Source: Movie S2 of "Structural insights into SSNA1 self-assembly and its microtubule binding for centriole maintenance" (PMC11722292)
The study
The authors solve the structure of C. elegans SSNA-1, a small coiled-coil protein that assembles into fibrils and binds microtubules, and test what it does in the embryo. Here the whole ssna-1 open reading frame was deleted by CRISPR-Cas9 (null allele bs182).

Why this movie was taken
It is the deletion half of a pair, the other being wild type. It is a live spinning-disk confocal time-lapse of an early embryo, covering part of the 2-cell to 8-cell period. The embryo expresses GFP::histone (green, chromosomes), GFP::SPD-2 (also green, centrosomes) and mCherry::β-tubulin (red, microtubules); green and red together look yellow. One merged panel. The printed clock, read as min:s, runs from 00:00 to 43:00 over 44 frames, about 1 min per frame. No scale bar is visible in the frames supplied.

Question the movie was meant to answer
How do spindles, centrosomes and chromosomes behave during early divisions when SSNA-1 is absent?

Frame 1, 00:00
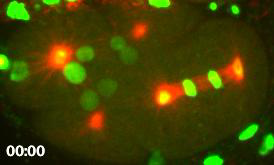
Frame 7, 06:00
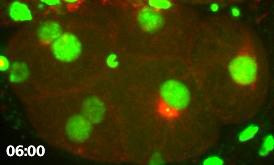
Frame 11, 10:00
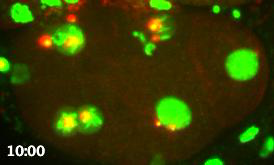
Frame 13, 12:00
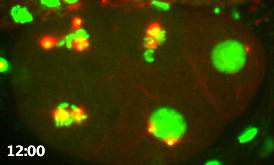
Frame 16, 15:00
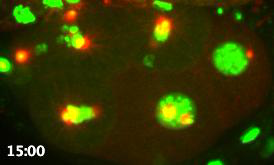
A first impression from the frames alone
Excess poles arise in only some cells, and the crowded dorsal array needs no new breakage. Frames: about 15 cells can be scored. AB (three foci), the anterior AB-derived cell (about four), P2 (four), the large third-cell daughter (three or four) and the dorsal cluster (about five to seven) exceed two. P1, EMS, MS, E, the ventral and third AB-derived cells, the far-anterior cell, the faint third-cell daughter and both ventral descendants show two. The anterior cell passes one focus to the far-anterior cell, which then shows two. Inference: if the roughly three other foci went to the dorsal cluster, ordinary duplication would give about six. New excess would then be needed in only about four of fourteen cells, so a surplus focus may duplicate like a normal centrosome and inheritance may amplify rare primary events.

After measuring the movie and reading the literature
Extra spindle poles are inherited and copied
In one worm embryo lacking SSNA-1, five of 15 scored cells had extra spindle poles; a cell with three poles passed one to each of three cells and all three then had at least two, while a crowded cell that received about three poles showed five, one short of exact doubling.

First, what is missing. Deciding whether each extra focus copies itself needs a centriole marker, depth and many mutant embryos. This is one ssna-1 null embryo with no depth information, no other mutant movie was available, and the one case of multi-pole inheritance came out one short of the prediction.

A normal dividing cell has two centrosomes, one per spindle pole. Here 5 of 15 scored cells have more: AB three, the anterior AB cell four, P2 four, the large daughter of the third AB cell four, and the dorsal cluster five. The cluster's five holds in four successive frames at every threshold, with fewer before and after as poles appear and merge. The other ten show two, though the second pole of the faint third-cell daughter is marginal. In the wild-type movie 10 of 10 scored cells have at most two. So the unevenness is real. By the reader's rule, four of fourteen cells need new excess (29%, interval 8-58%). That does not support calling such events rare, and excess hidden inside a blurred pole could shift one back a cycle.

The best evidence for copying is AB, not the cluster. AB's three poles went to three cells, and 3 of 3 then had two or more. At least one was surplus, so a surplus pole can double. Across all single-pole hand-overs 12 of 12 recipients have two or more, but most of those poles were ordinary.

The dorsal cell received about three foci; the anterior cell's fourth went to the far-anterior cell. Doubling predicts six; five are seen. One pole may be hidden: a normal deep cell in the control also shows only one of its two poles for four frames. Or a focus failed to duplicate, or new breakage made up the number. 'Needs no new breakage' is allowed, not shown. The reader's own refuting condition, one or two foci inherited and five seen, is not met. The cause of the excess is untested here.

The source paper shows this embryo in Fig. 1D, marking three AB poles and five cluster poles, but three rather than four in P2 and in the cluster's neighbour. Fig. 6 and the supplement add nothing on inheritance.

The idea is in print. PMC12141670 states that defects are stochastic, that extra centrioles arise by fragmentation, and that 'each centrosome is capable of duplication' in the daughters of a multipolar cell. Multipolar two-cell embryos and division-pattern modelling in sas-1 are also known. What remains is a small question: whether every fragment duplicates equally well.

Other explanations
1. All three inherited foci doubled and one of six poles is hidden. For: crowding; overlapping foci in the anterior cell and P2 drop the count by one; a normal wild-type cell hides a pole for four frames. Against: five at all thresholds in four successive frames, none with six. About 0.4.

2. Incomplete duplication, 2+2+1=5, one inherited focus failing. For: exact count; one inherited focus is dim at frames 17-18. Against: dimness is not informative here, and no single-pole recipient failed (0 of 12). About 0.25.

3. Poor duplication with new breakage making up the number. For: new excess appears in P2, the anterior cell and the large third-cell daughter. Against: published duplication competence of surplus centrosomes. About 0.2.

4. Wrong inheritance count: the foci belong to two cells, or one blurred focus holds two. For: no membrane marker. Against: the authors colour the five poles as one cell. About 0.15.

5. Hidden excess, compatible with 1-4: a pole that looks single may already hold extra centrioles, moving 'new excess' back one cycle. For: in print an extra SAS-7 focus appears inside the pole in the previous telophase. My SPD-2 check of the AB, P2 and third-cell poles could not settle it. It weakens the 4-of-14 tally.

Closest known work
Nearest: PMC12141670 (opened), the companion paper. Same: ssna-1 null, same three reporters, multipolar spindles scored cell by cell, 'stochastic' and not biased to a lineage; Fig. 4A legend: 'Each centrosome is capable of duplication as shown in the subsequent daughter cells' (from a multipolar EMS into E and MS); all extra poles positive for ZYG-1 and SAS-4; fragmentation shown with SPOT::SAS-4; discussion adds fragmentation followed by reduplication. Differs: no tally separating inherited from new excess in the parts read; its multipolar spindles were 89.6% tripolar and the rest tetrapolar, so five poles in one cell is extreme. Left as new: only the per-focus bookkeeping (3 in, 5 out) in one cell, which this movie cannot resolve. Its figures were not viewed, only their legends.

PMC12599939 (opened): multipolar spindles in 6/14 two-cell ssna-1 null embryos, so a tripolar AB is not odd.

PMC4238951 (opened): sas-1 mutants; division patterns followed and simulated; in five of nine embryos with tripolar spindles at least one pole lacked GFP-SAS-6. Different gene, but a pedigree model of unstable centrioles, and a warning that a pole need not hold a full centriole.

PMC10158834 (listing only, not opened): stochastic segregation of sperm centrioles.

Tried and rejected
Red intensity per focus, to tell fragments from whole centrosomes: rejected, foci saturate and wild-type pairs also differ, e.g. (100,36) and (105,19) at frame 42. Fine-scale detector: split saturated blobs into false pairs; replaced by a coarser one with merging. SPD-2 dots at telophase for hidden excess: pairs visible in wild type, not resolvable in the mutant. Enhanced red for cell borders: not decisive for the cluster. Lower threshold to find a sixth cluster pole: only one extra spot, at frame 30 near the edge (138,13) with L 12, at background level. The '6-7' end of the reader's range: rejected. 'Three or four' for the large third-cell daughter: four.

